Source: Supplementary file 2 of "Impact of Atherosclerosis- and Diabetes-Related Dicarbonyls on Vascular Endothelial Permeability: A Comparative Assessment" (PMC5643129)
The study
The authors compare three reactive dicarbonyls that rise in atherosclerosis and diabetes, malondialdehyde (MDA), glyoxal and methylglyoxal, for their effects on barrier function, cell motility and the cytoskeleton in the human endothelial cell line EA.hy926.

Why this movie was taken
It is one of four matching movies (control, MDA, methylglyoxal, glyoxal) used to examine movement of the cortical cytoplasm and lamellipodia. Subconfluent cells on gelatin were kept in 250 µM MDA in HBSS for 4 hours, then filmed at 37°C with the MDA still present. Single panel, phase contrast, 40x objective, no fluorescent marker; grey levels reflect optical differences in the cells, not a specific molecule. One frame every 20 s for 1 hour (180 frames). No clock or scale bar is printed.

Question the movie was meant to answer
How do the cell edges, the contacts between neighbouring cells and the cell interior behave over an hour in the presence of MDA?

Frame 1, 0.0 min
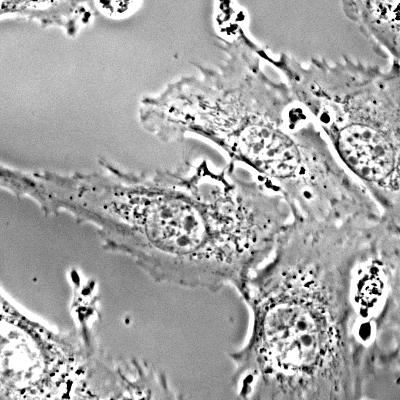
These human endothelial cells (EA.hy926) are held between spreading and pulling, as cells of a vessel lining are. Normally, actin polymerisation pushes out thin lamellipodia at free margins, myosin tension draws edges in, and cadherin-based junctions anchored to cortical actin hold neighbours together; barrier tightness depends on that balance. MDA, a lipid-peroxidation product, reacts with protein amines such as lysine and can crosslink proteins, so the film asks whether edges, contacts and interior still move after 4 hours of exposure.

The central cells remain well spread, with intact oval nuclei, prominent nucleoli and granules crowded around them, probably mitochondria, endosomes and lipid droplets. The upper central cell extends a broad, thin lamella into open substrate, while its neighbour below is stretched into a long tapered process with spiky margins, which may be retraction fibres or small protrusions. Smooth, concave free edges suggest contractile tension. Neighbours still touch, but openings crossed by thin bridges separate the two central cells, and a slit lies beside the cell below. Small, rounded, highly refractile bodies full of dark granules are probably dying cells or fragments. One frame cannot show whether gaps are opening or closing, or whether MDA caused them.

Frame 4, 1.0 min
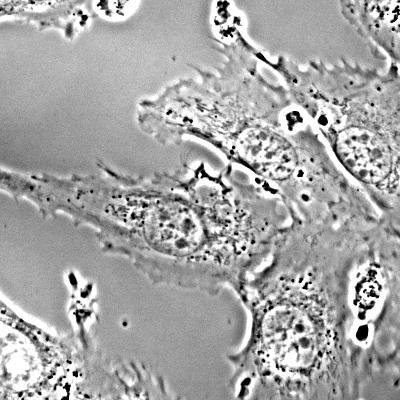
Over this first minute the cells hold their shape. Edges, junctions and nuclei shift together with debris on the bare substrate, so that displacement is stage drift rather than migration. Once it is discounted, the upper cell's broad lamella shows no clear net advance or withdrawal. Other spreading cells often move their edges by about a micrometre a minute, which should be just detectable here, so protrusion and retraction are either slow or balanced.

The thin bridges between the two central cells persist, and the openings beside them neither widen nor seal. The concave margins also stay put, as expected if contractile tension is balanced by adhesion to gelatin and to neighbours. Inside, small granules around the lower central nucleus rearrange slightly, probably through motor-driven transport or confined jiggling, so the cytoplasm does not look frozen. One quiet minute cannot show that MDA has stiffened the cortex; that needs longer observation and the control film.

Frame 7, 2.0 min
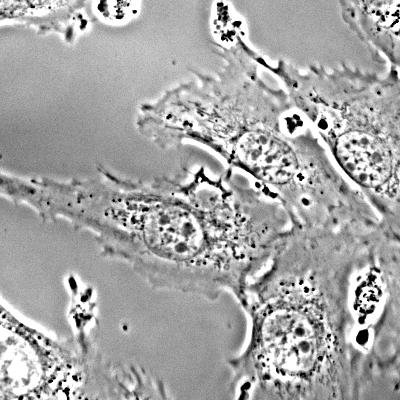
The cells keep their edges and contacts nearly stationary for a second minute, while the cytoplasm behind them goes on moving. In the upper central cell, a compact cluster of dark granules beside the nucleus loosens into separate lobes. A single granule just beyond it, already apart at the start, holds its place, so nothing here shows an organelle leaving the group. Granules around the lower cell's nucleus also reshuffle over short distances, with no consistent direction. This supports the earlier view that the interior is still mobile, but motor-driven transport cannot be told from passive jiggling here.

With stage drift discounted, the upper cell's lamella and spiky margin gain or lose no clear ground. The bridges between the central cells neither snap nor thicken, and the slit beside the lower cell stays open. Adhesion and tension therefore look balanced for now; whether MDA has slowed edge turnover remains unresolved.

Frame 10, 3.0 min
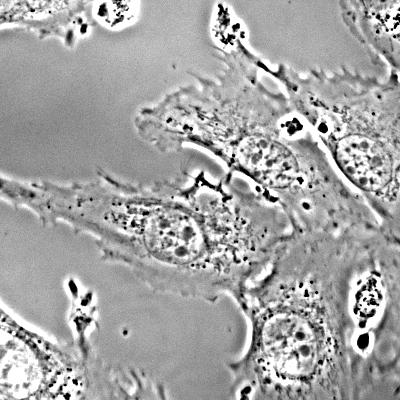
The upper central cell shows that its granule movements are local and reversible, not a net outward flow. The cluster beside its nucleus, lobed a minute ago, draws back into a compact clump, while the single granule apart from it keeps the same distance. Confined jostling, perhaps with brief pulls on a shared tether, fits this better than transport along a microtubule.

Inside the rounded, refractile bodies, dark granules shift more freely: in the one between the upper cell and its right-hand neighbour, they open into a ring and one granule separates to the side. Such tumbling is common where cytoskeletal structure has been lost, so these bodies are probably dying cells or fragments, though that is not proven here.

After allowing for drift, the living cells' margins, the bridges and the slit hold their positions. Mobile granules beside steady edges do not show that MDA selectively slows the cortex.

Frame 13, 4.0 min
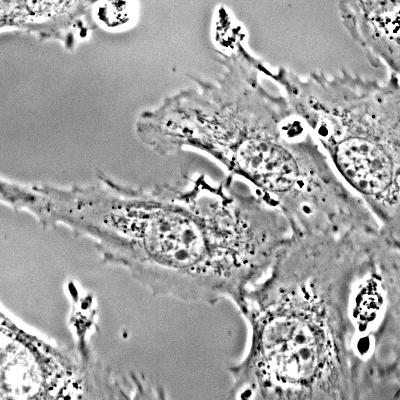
The living cells hold their edges and contacts for a fourth minute, and their interior is quieter than before. With drift discounted, the upper cell's lamella and the concave margins keep their outlines, the bridges still span the openings between the central cells, and the slit neither closes nor lengthens. No bridge recoils or buckles, so tension and adhesion still appear matched, though a static shape cannot tell active balance from a stiffened, crosslinked cortex.

In the lower central cell, a small hooked organelle, perhaps a mitochondrion or a chain of granules, keeps its bend and position while nearby granules shift only slightly. In the upper cell, the single granule stays at its fixed distance from the cluster beside the nucleus, which adds to the case for confinement over directed transport.

The rounded bodies remain the most restless: the ring of granules in the one between the upper cell and its right-hand neighbour flattens into a clump, consistent with loosely held contents.

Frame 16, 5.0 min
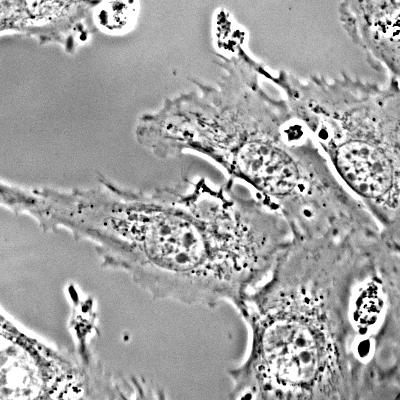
The living cells keep their boundaries for a fifth minute, with only small organelle movements behind them. Once the shared stage drift is removed, the upper cell's lamella and the concave margins show no net protrusion or retraction. The bridges between the central cells stay intact and the slit neither seals nor spreads, so there is no sign yet that these contacts are failing or being repaired.

The cell below shows the clearest interior change: dark granules above its nucleus, previously lined up closely, become more separate. Short microtubule-based steps could do this, but so could passive jostling or a slight focus change. In the lower central cell the hooked organelle keeps its bend, and in the upper cell the single granule stays beside its cluster, both consistent with confinement.

In the rounded body at the upper left, probably a dying cell, the granules regroup again, while the clump beside the upper cell now changes little. Restlessness therefore differs between these bodies and over time.

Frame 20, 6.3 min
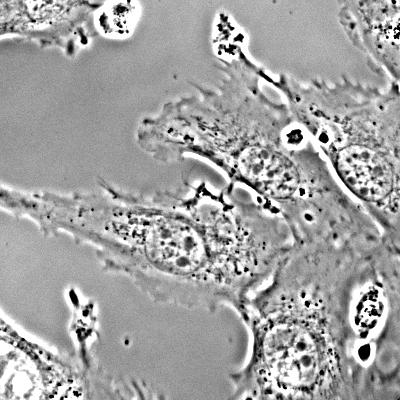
The cell at the upper right begins to remodel its free margin while the other living cells hold still. Within its thin edge a faint dark spot condenses between about 5 and 6 min into a compact dark body, probably a fold or ruffle lifted by actin turnover, although an engulfed fluid vesicle could look similar. It forms behind an edge that does not clearly advance, so this is local turnover rather than net spreading. Its lower edge still reaches the right-hand neighbour.

Elsewhere, after stage drift is discounted, the bridges between the central cells stay unbroken, the slit remains open and the upper cell's scalloped tip gains no ground. Beside that cell's nucleus the compact granule cluster becomes lobed again, with the single granule still next to it, which supports reversible jostling over outward transport.

The elongated refractile body above the upper cell shows its granules spreading into separate clumps, so this body too has loosely held contents, although whether it is dying remains unproven.

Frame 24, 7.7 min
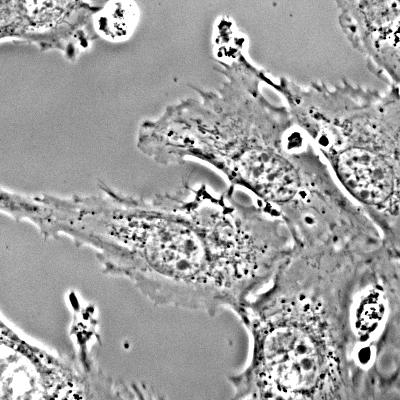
The upper-right cell keeps folding its margin, while the contacts among the other cells hold. The dark body in its thin edge stays compact and prominent, and lower down a second small dark spot appears by about 7 min where its bright edge runs toward the right-hand neighbour. A small fold or an attachment point under tension could make such a mark. The contact itself is still unbroken, so the remodelling is confined to the margin for now.

With drift removed, the bridges between the central cells neither snap nor slacken, the slit keeps its length, and the upper cell's dark, scalloped tip gains no ground. Nuclear outlines soften while many granules stay crisp, suggesting a slight focus shift; that cannot by itself produce the new spots, since they grow differently from their surroundings.

Beside the upper cell's nucleus, the granule cluster changes shape slightly but remains in place, again favouring confinement. In the elongated refractile body, scattered granules gather into upper and lower groups, so its contents remain loosely held.

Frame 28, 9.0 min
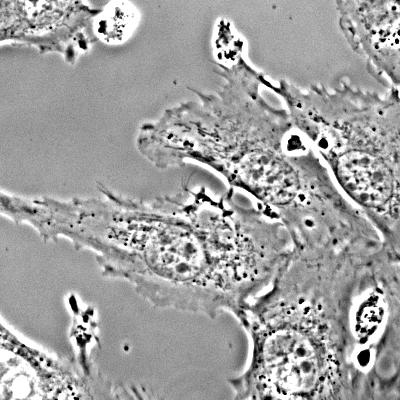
The upper-right cell gives the clearest edge activity so far, while the other contacts hold. The dark fold in its margin stretches into a bar lying along the edge, and the second spot, nearer the right-hand neighbour, persists. Actin-driven ruffling or folding of a thin lamella fits a structure that lengthens in place over a minute or two without the edge advancing.

A small rounded loop also comes to lie over the right-hand neighbour's spiky margin late in the interval, but it is first seen over bare substrate a little way off. It is therefore probably a particle or loose vesicle floating past, not a protrusion of that cell, whose spikes keep their shape beneath it.

With drift removed, the upper cell's lamella, the bridges between the central cells and the slit show no net change. The granule cluster beside the upper cell's nucleus stays compact. In the elongated refractile body the granule groups rejoin into a more continuous column, and the rounded body beside the upper cell extends a small spur from its dark clump, both as loosely held contents would.

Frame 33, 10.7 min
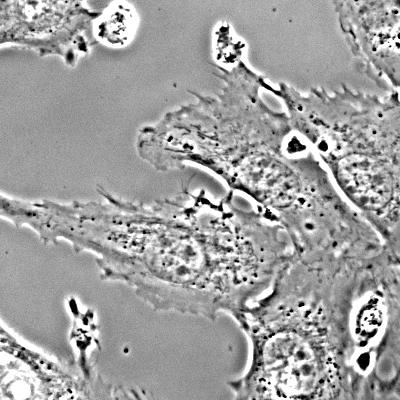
The upper-right cell's margin continues to fold, and the remaining contacts hold. Its dark fold now lies as a distinct bar along the edge, with a chain of smaller marks below it leading toward the contact with the right-hand neighbour. A persistent ruffle in a lamella that is not advancing would look like this, so this cell's cortex is still turning over in MDA.

The small rounded body over the right-hand neighbour's spikes moves off across bare substrate, changing from pale to dark as it goes, and leaves the spikes unchanged. That is a floating particle or loose vesicle, not actin-driven activity.

With drift discounted, the bridges, the slit and the upper cell's lamella show no net change. Small granules near the upper cell's nucleus become clearer while nuclear detail softens, so a focus shift explains this as well as transport does.

The clump beside the upper cell becomes more triangular, and granules in the upper-left body regroup toward its middle, again consistent with weakly anchored contents.

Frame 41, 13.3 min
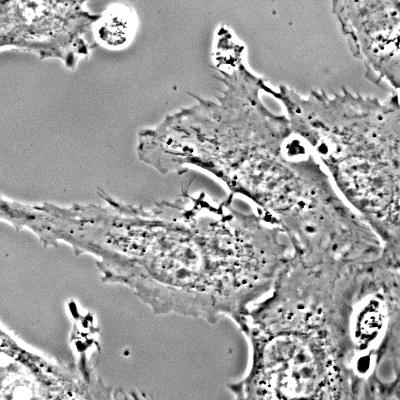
The upper-right cell keeps ruffling, still without net advance. The dark bar in its margin thickens, then opens into a wavy, beaded line along the edge by the end, and its lower edge still meets the right-hand neighbour. The floating body passes close to this margin, fades and is nearly gone by the end, probably out of focus, so it is separate from the fold.

With stage drift discounted, the bridges between the central cells neither part nor thicken, and the slit stays open. The upper cell's tip keeps its position to within the smallest shift that could be detected, but dark ridges sharpen along its outer and lower rim. Small folds of the lamella could do this, as could focus, and neither amounts to retraction.

Behind these edges, small granules in the lower central cell regroup around the nucleus without net flow, and the upper cell's cluster keeps its single neighbour. The elongated refractile body tapers at its top as its granules rearrange, and the clump beside the upper cell loosens into lobes, again suggesting weakly anchored contents.

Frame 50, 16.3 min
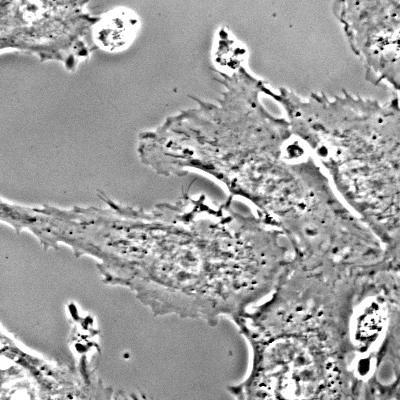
The upper-right cell begins to shift its lower edge beside the right-hand neighbour. The dark fold along its margin runs on as a wavy line, and near the contact the lower edge develops a sharper, dark-edged step as the adjoining cytoplasm starts to draw back, by only a very small distance. Contractile tension starting to exceed adhesion there would produce this, and the ruffle beside it shows that the edge is not rigid. The cells still meet at the edge of view.

The other contacts stay balanced. With drift discounted, the bridges between the central cells and the slit beside the lower cell persist, the right-hand neighbour keeps its spikes, and the upper cell's tip does not draw in. Nuclear detail softens in several cells together, which points to a focus shift rather than nuclear change.

The refractile bodies go on rearranging. In the upper-left one, granules spread from a central cluster and one lies near the rim by the end. The elongated body's column opens into clumps, while the dark clump beside the upper cell looks smaller, perhaps by turning or leaving focus.

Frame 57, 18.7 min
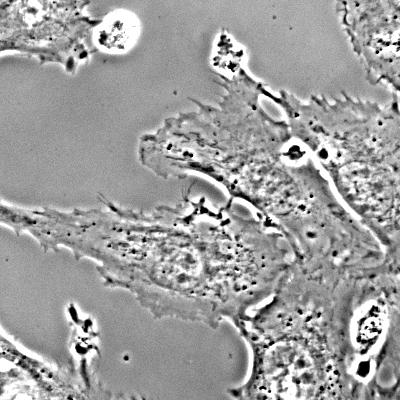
The upper-right cell goes on drawing its lower edge back from the right-hand neighbour. The step near their contact becomes a dark, folded band with a bright rim, and the granules behind it shift in the same direction, so the cell body moves with the edge and this is not only a change in halo. The contact is still present, drawn toward a dark strand at the edge of view. Myosin tension pulling on a weakening adhesion is the likely cause, though neither is reported here.

Other contacts are steady: the bridges between the central cells hold, the slit stays open and the upper cell's tip gains or loses no clear ground. Nuclear outlines and nucleoli sharpen again in the lower central cell and its right-hand neighbour, which supports an earlier focus shift.

The clump in the rounded body beside the upper cell spreads into a crosswise bar with a pointed end, so its smaller look before was probably turning or defocus. In the upper-left body the granule near the rim is no longer distinct there, again suggesting weakly anchored contents.

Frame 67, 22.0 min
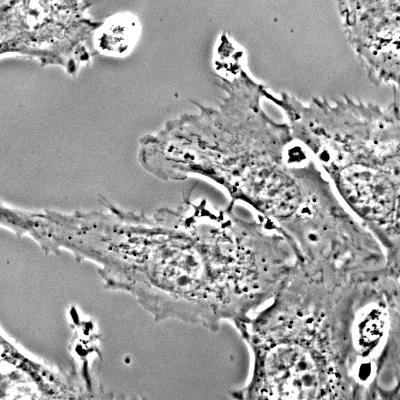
The upper-right cell comes away from most of its visible contact with the right-hand neighbour. Its lower edge lifts, and by the end a strip of bare substrate about a fifth of a nuclear length wide lies between them, spanned by one thin strand at the edge of view. The strand is probably a retraction fibre or a last adhesive tether. Granules behind the edge move back with it, as expected if contraction is hauling in the cell body, and the dark fold on its side margin curls into a loop farther from the contact. A gap has thus opened locally in MDA, though the frame's edge hides whether the cells still touch beyond it.

Elsewhere the bridges between the central cells and the slit persist. The upper cell's tip shows a smoother lower rim without clear advance, which focus could explain because nuclear envelopes also sharpen; the smooth oval nuclei show no fragmentation.

Beside the upper cell's nucleus, the granule cluster draws into a roughly triangular clump. In the rounded body beside that cell the crosswise bar thickens into a block, and granules in the elongated body gather into two groups.

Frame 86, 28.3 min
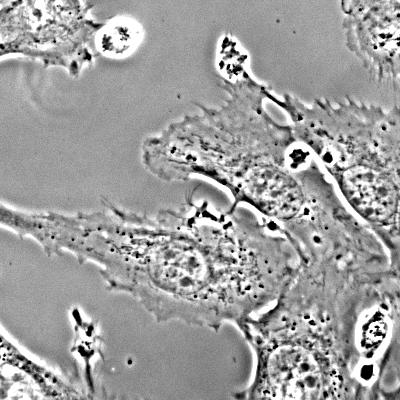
The upper-right cell completes a marked withdrawal from the right-hand neighbour. Its lower edge retreats quickly until about 25 min and then slows, so the bare gap reaches somewhat under half a nuclear length, and the granules behind move the same way. Fine parallel strands left in front of the edge are probably retraction fibres, formed where membrane stays stuck to gelatin as tension pulls the cell body back. On its side margin, a thin pale lamella becomes visible as the dark loop shifts upward. The same cell therefore withdraws at one edge while keeping a thin lamella at another.

Other contacts change less. With drift removed, the bridge between the central openings stays unbroken but begins to thin. The bright border between the upper cell and its right-hand neighbour gains a short extension at its lower end. The slit and the neighbour's spikes persist.

The granule cluster beside the upper cell's nucleus loosens from its usual neighbour again, as confined jostling would. In the rounded body beside that cell the block breaks into a lobed, star-like cluster, and in the upper-left body granules separate into two groups.

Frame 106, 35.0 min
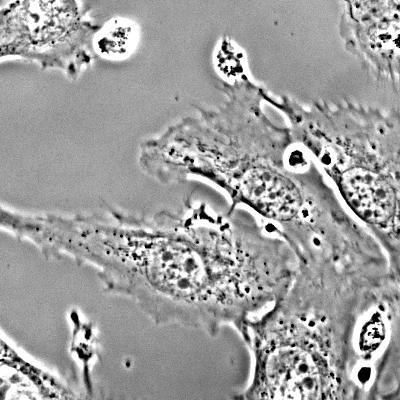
The upper-right cell settles after its withdrawal: its lower edge and granules retreat only slightly farther, and the gap to the right-hand neighbour stays open with strands still lying in front of it. On its side margin a dark fold forms in the pale lamella from about 30 min, with a small outward bulge. Actin-driven ruffling fits, since the fold appears while nearby margins only blur; the bulge is too small to call spreading.

The bridge between the central openings becomes a longer, thinner and paler strand without breaking, so the link is being drawn out or losing material even though the openings persist. Focus moves up into the thicker cell bodies and exaggerates this: nucleoli and chromatin sharpen while the neighbour's spikes soften. The slit beside the lower cell also looks broader, but its halo would thicken with defocus, so opening is not established.

In the rounded body beside the upper cell, the star-like cluster tightens into a compact mass. In the upper-left body one dark clump remains toward one side as finer granules scatter. The cluster beside the upper cell's nucleus keeps its small neighbour.

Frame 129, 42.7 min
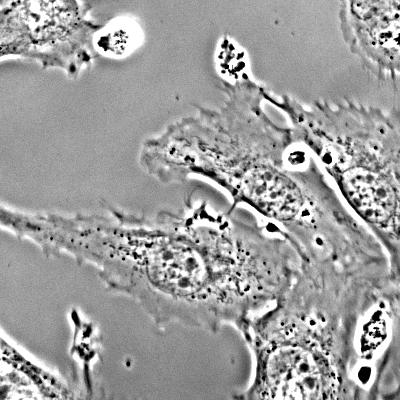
The upper cell now moves individual organelles a net distance. A small granule, long stationary well away from the nucleus, travels about an eighth of a nuclear length between 39 and 42.7 min and stops close to the cluster's usual neighbour. A motor stepping along a microtubule fits this brief, directed run. A larger dark granule has crept steadily the other way from the start and is now about a sixth of a nuclear length farther out, slowly enough for stretching or transport.

Contacts persist but are not frozen. The thinned bridge stays unbroken. The upper-right cell keeps its withdrawn edge, and the fold in its side margin fades without advance. Where the lower central cell meets the cell below, a pale streak condenses into a small refractile spot, perhaps a pinhole between the cells or a fluid vesicle. The slit looks slightly broader near 41 min, when focus is still high, so opening remains unproven.

The upper-left body bulges away from the adjoining cell while coarse dark material collects at the opposite end; residual contraction, swelling or tilting could do this. Beside the upper cell, the compact granule mass elongates and opens a pale centre.

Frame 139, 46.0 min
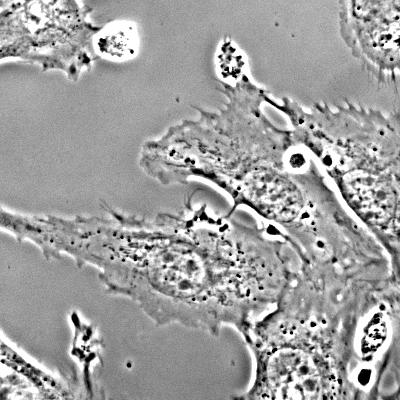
The living cells still hold their contacts, and a thread-like organelle becomes active in the lower cell beside the two central cells' meeting line. From about 44 min a short dark thread, probably a mitochondrion, appears there and changes angle and shape within a minute or so. By the end it lies along the side of the pale patch next to the dark line, giving that patch a smoother, oval outline. The patch itself was there at the start of the film, so this is not a new gap. Focus has also moved toward the substrate, which sharpens thin margins and may help the thread into view.

The thinned bridge remains unbroken, and the slit beside the lower cell looks narrower as focus returns, so its earlier broadening was largely defocus. The right-hand neighbour's spikes keep their former arrangement. The gap below the upper-right cell stays open with its fringe of strands, and its pale margin gains no ground.

The upper-left body loses some of its bulge, and a granule now sits near its far rim. Beside the upper cell, the granule mass closes its pale centre and rounds up, consistent with loose anchoring or turning.

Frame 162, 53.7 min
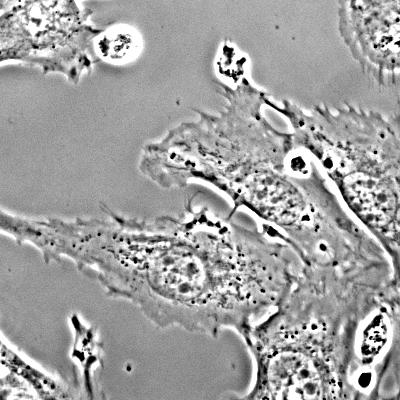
The upper cell brings two granules together. The granule that had stayed beside the nuclear cluster moves away from it, reaching the small granule that had earlier travelled inward; by about 51 min they touch and by the end they lie as a pair. Motor-driven movement along a shared track could do this, and such close pairing can precede fusion of endosomes or lysosomes, but contact alone does not show fusion.

Next to the central cells' meeting line, the short dark thread in the lower cell keeps bending and turning, as a mobile mitochondrion would. As it swings away, the pale patch loses its sharp edge but does not close or fill, so this is organelle movement, not repair of a gap. The small refractile spot at the seam with the cell below persists.

With drift discounted, the thinned bridge holds, the slit stays open, the upper cell's lamella gains no clear ground, and the upper-right cell remains withdrawn.

The upper-left body rounds up further. The mass beside the upper cell becomes lobed with a small granule at its side, and granules in the elongated body gather into coarser clumps, again as loosely anchored contents would.

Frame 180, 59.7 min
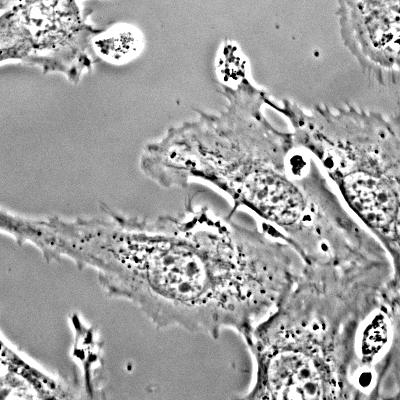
The living cells end the hour with their remaining contacts intact. After allowing for drift, the thin bridge still crosses the openings between the central cells, the upper cell's lamella holds its ground and the slit shows no consistent change in width. The upper-right cell stays withdrawn from the right-hand neighbour, with strands in front of its edge and a smooth, thin lamella around its side, so the gap opened earlier has not been resealed within view. In the upper cell, the paired granules become a single elongated body lying apart from the nuclear cluster; they may have fused or may simply overlap.

The upper-left body changes from round to pear-shaped, tapering toward the adjoining cell as its coarse material disperses. A remaining attachment could draw it out, though tilting or residual contraction would also fit. In the elongated body, clumps break into separate granules. Beside the upper cell, the small side granule soon rejoins its mass.

Across the hour most margins and contacts stay quiet while organelles keep moving, but one cell ruffles and withdraws. That fits low or balanced edge turnover with local failure; attributing it to MDA requires comparison with untreated cells.

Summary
Endothelial cells hold their shape by balancing actin protrusion, myosin tension, adhesion to gelatin and cadherin junctions. After 4 hours in MDA, most cells kept that balance for the hour: once stage drift is removed, the upper cell's lamella gained no ground, and the bridge between the central cells thinned from about 25 to 35 min but survived. Organelles jostled locally, a few travelled a net distance, and the rounded, probably dying bodies rearranged throughout.

One cell was an exception. The upper-right cell folded its margin from about 5 min and began to draw back near 15 min. Between about 18 and 28 min it withdrew from its visible contact with the right-hand neighbour, fastest from 20 to 25 min. It left a gap somewhat under half a nuclear length wide, with a fringe of strands, still open at 59.7 min. The bright border between the upper cell and that neighbour also gained a short extension at its lower end.

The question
The movie answers this in part. Most free edges and contacts stayed nearly still, but the upper-right cell ruffled and one contact opened, so edges and junctions can still move in MDA. The interior stayed mobile: most granule movements were short and reversible, with a few directed ones. In the matching control film a broad lamella was drawn in over about ten minutes and gaps between cells changed shape, opened and closed repeatedly; whole-field change over five minutes was about twice that seen here. This agrees with reduced edge turnover in MDA. It is one field per condition, with different cell densities and focus, so it does not prove a cause. In confluent endothelial cells, local lamellipodia and barrier resistance fall together with thrombin and rise together with S1P (PMC4320108), so quieter edges could matter for the barrier, but permeability was not filmed.

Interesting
1. The upper-right cell's granules moved back with its edge, and the strands it left resemble retraction fibres. Tension may have overcome a weakened contact locally. I am confident of the withdrawal, less of complete separation, because the contact lies at the frame's edge. VE-cadherin and actin imaging in a wider field, with and without a ROCK inhibitor, would test this.

2. A large dark granule in the upper cell crept steadily outward for the whole hour, by about a fifth of a nuclear length, while a smaller one ran inward between 39 and 42.7 min and later paired with the granule beside the nuclear cluster. The first may be stretching or slow transport; the second looks motor-driven. I am fairly confident of the displacements, not their causes. Tracking many granules with membrane markers, with nocodazole or blebbistatin, could separate these.

3. The upper-left refractile body became pear-shaped while its granules dispersed. It may be a dying cell still attached and contractile, or simply tilting. Confidence in the cause is low; annexin V, propidium iodide and z-stacks could decide.

